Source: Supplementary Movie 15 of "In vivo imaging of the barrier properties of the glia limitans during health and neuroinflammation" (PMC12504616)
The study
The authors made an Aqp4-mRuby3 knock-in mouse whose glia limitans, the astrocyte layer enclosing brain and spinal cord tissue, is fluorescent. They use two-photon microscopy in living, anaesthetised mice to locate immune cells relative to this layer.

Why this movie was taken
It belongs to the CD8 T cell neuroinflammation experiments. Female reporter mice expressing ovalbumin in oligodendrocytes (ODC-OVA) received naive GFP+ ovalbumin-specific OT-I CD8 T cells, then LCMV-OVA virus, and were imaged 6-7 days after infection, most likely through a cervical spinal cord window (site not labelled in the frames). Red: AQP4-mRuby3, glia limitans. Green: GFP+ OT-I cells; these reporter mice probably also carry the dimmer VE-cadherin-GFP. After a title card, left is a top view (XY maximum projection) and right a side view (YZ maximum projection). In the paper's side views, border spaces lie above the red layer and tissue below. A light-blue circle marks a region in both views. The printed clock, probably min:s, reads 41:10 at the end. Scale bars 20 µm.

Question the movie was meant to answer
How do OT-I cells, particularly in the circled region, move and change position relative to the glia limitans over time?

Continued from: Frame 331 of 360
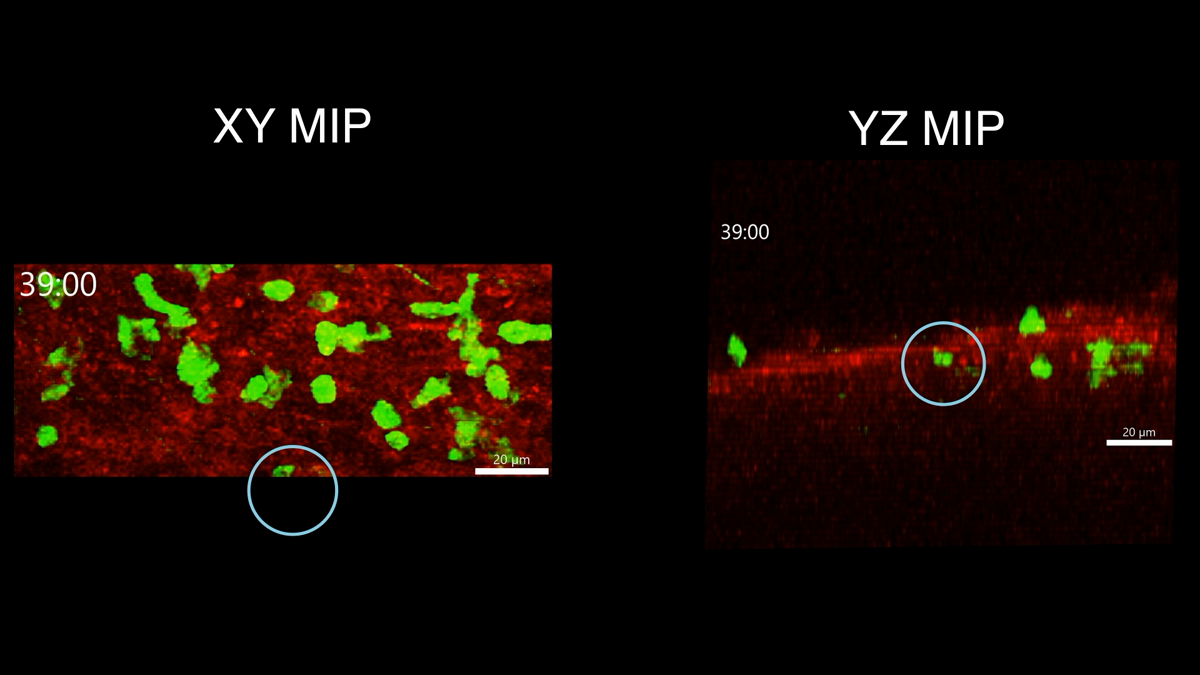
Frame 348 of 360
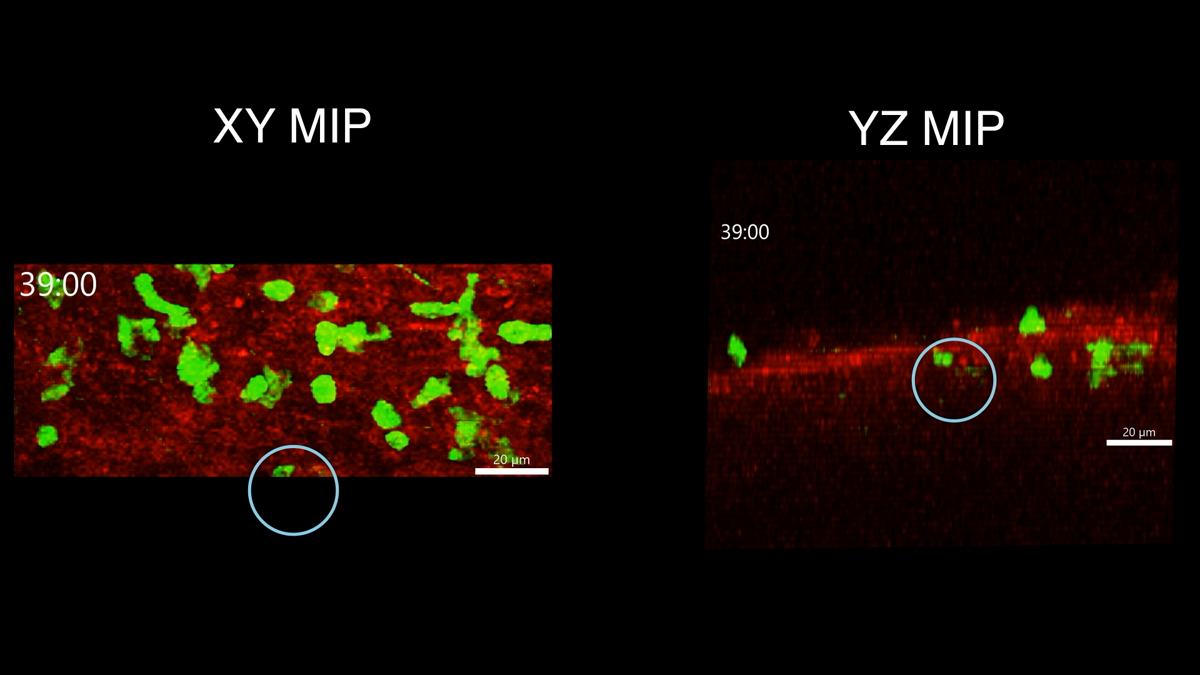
The circled OT-I cell and the glia limitans have not advanced: the clock holds at 39:00 with the same volume, and only the authors' circle slides deeper in the side view, so this is not evidence of further descent.

The held view suggests that entry is nearly complete but not finished. The small, two-lobed body lies mostly just beneath the brightest AQP4-mRuby3 line, while one upper corner still overlaps it. A T cell whose trailing end has yet to leave the gap between endfeet would look like this, though blur in depth could produce the same overlap. The visible body is only about 6 µm across, smaller than most of its neighbours, and from above it is a sliver at the imaging edge, so probably only part of the cell is captured. The missing part could lie on either side of the barrier. The AQP4 line continues past the cell without a resolved gap.

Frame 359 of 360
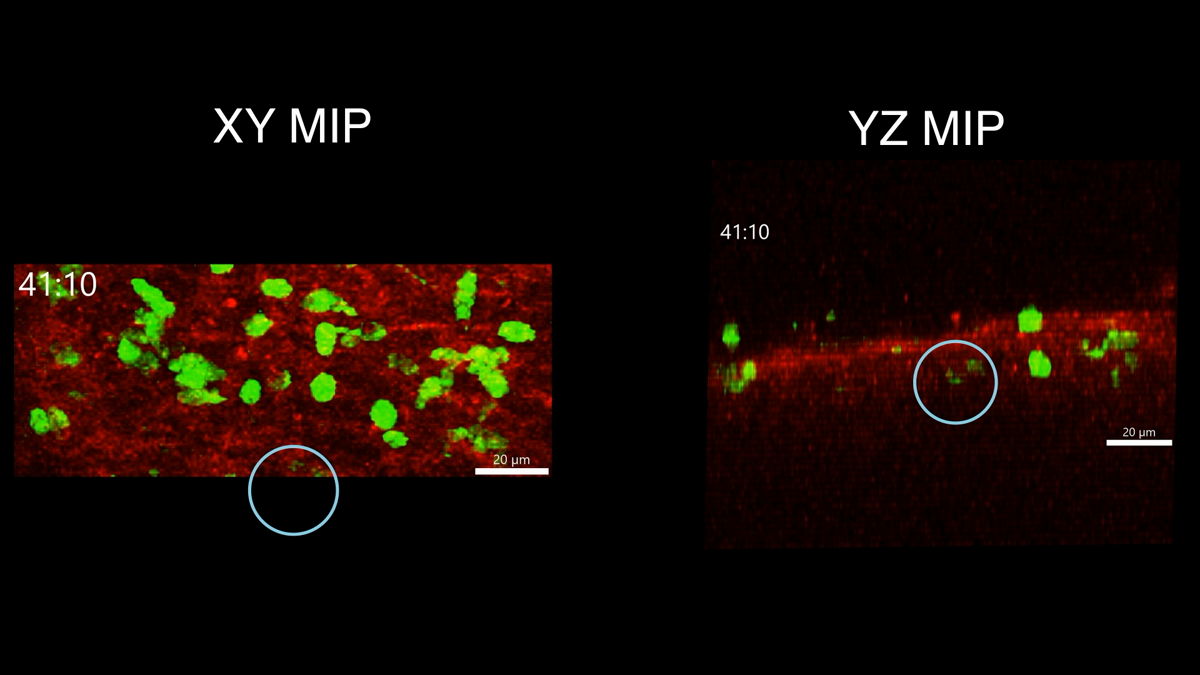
The circled OT-I cell no longer shows a compact body at the glia limitans; only dim GFP fragments remain, roughly 8–11 µm below the brightest AQP4-mRuby3 line, with no cell body directly above them on the border face. This fits a T cell that has released its trailing end and moved inward. However, similar fragments were already there at 39:00, and from above only faint traces remain at the imaging edge, so the cell may simply have crawled out of view. The order since 30:20, from border face to band to tissue side, makes a crossing within about ten minutes plausible. It was not continuously tracked, because a neighbour covered the site at 34:40 and 36:50. No lasting gap is resolved, so any passage was probably local and quickly resealed.

Elsewhere, T cells remain motile: a new body lies in or just below the band near the end where the sheet runs deeper, and the tissue-side group at the shallower end breaks into dimmer pieces. The compact tissue-side cell and the cell at the band's upper margin above it still keep their sides, as they have since 0:00, so behaviour at this barrier stays mixed to the end.

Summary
The glia limitans, a sheet of AQP4-rich astrocyte endfeet, separates border spaces from tissue. Other work describes crossing it as a separate step that T cells take after leaving vessels [PMC8899531]. Here, OT-I cells lay on both sides from 0:00, so some had probably entered earlier. Over 41 minutes most crawled, changed shape and formed brief clusters, including a tissue-side chain present at 21:40 and dispersed by 23:50.

A minority stayed. A compact tissue-side cell and a second cell at the upper margin of the AQP4-mRuby3 band, almost directly above it in the side view, kept their places in all twenty volumes, about 14 µm apart in depth. A third, tall border-side cell held its place until 17:20 and was gone by 19:30, and one cell stood clear of the endfeet in the border space from 13:00 to 21:40.

The circled cell stood on the border face at 30:20 and lay in the band at 32:30. At 34:40 signal at its site spanned the band, but a crawling neighbour overlapped it there and accounts for the compact in-band body at 36:50. At 39:00 a small body lay mostly beneath the brightest AQP4 line; at 41:10 only dim tissue-side fragments remained. The sheet shifted but showed no lasting gap.

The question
The movie answers this partly. OT-I cells move along both faces of the glia limitans, and the circled region plausibly shows one passing inward within about ten minutes. Frames 288 (30:20, border side), 301 (34:40, signal reaching the tissue) and 331–348 (39:00, mostly beneath) carry the evidence; frame 359 (41:10) shows only fragments in tissue. The authors' circle also slides while the volume is held, so its motion is not evidence of cell movement. Two-minute sampling, the neighbour's overlap at 34:40 and 36:50, and the cell's position at the imaging edge leave replacement or sideways exit possible. Other cells suggested passage, but none could be traced through. One apparent candidate, in the band above the compact cell, was a stationary cell seen in every volume.

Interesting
First, two neighbouring cells, one at the border margin and one in the tissue, barely move for 41 minutes while others turn over around them. Antigen recognition or adhesion could hold each of them. I am confident of their persistence, not its cause. Calcium imaging in OT-I cells, MHC class I blockade, or mice lacking ovalbumin could test this.

Second, the circled signal at 39:00 lies roughly 8 µm along the sheet from its starting site as well as deeper. If it is one cell, entry may combine crawling with squeezing, perhaps in search of a permissive site. My confidence is low, because the cell was not followed through 36:50. Faster volumes centred on the site, sparse photoconversion of single cells and a nuclear label would test it.

Third, the AQP4 layer shows no lasting gap despite a plausible passage, suggesting local opening and rapid closure. I am moderately sure that no large gap persists, but a small one could be missed. Higher-resolution imaging with a basement-membrane label, followed by electron microscopy of the same site, could show the route.

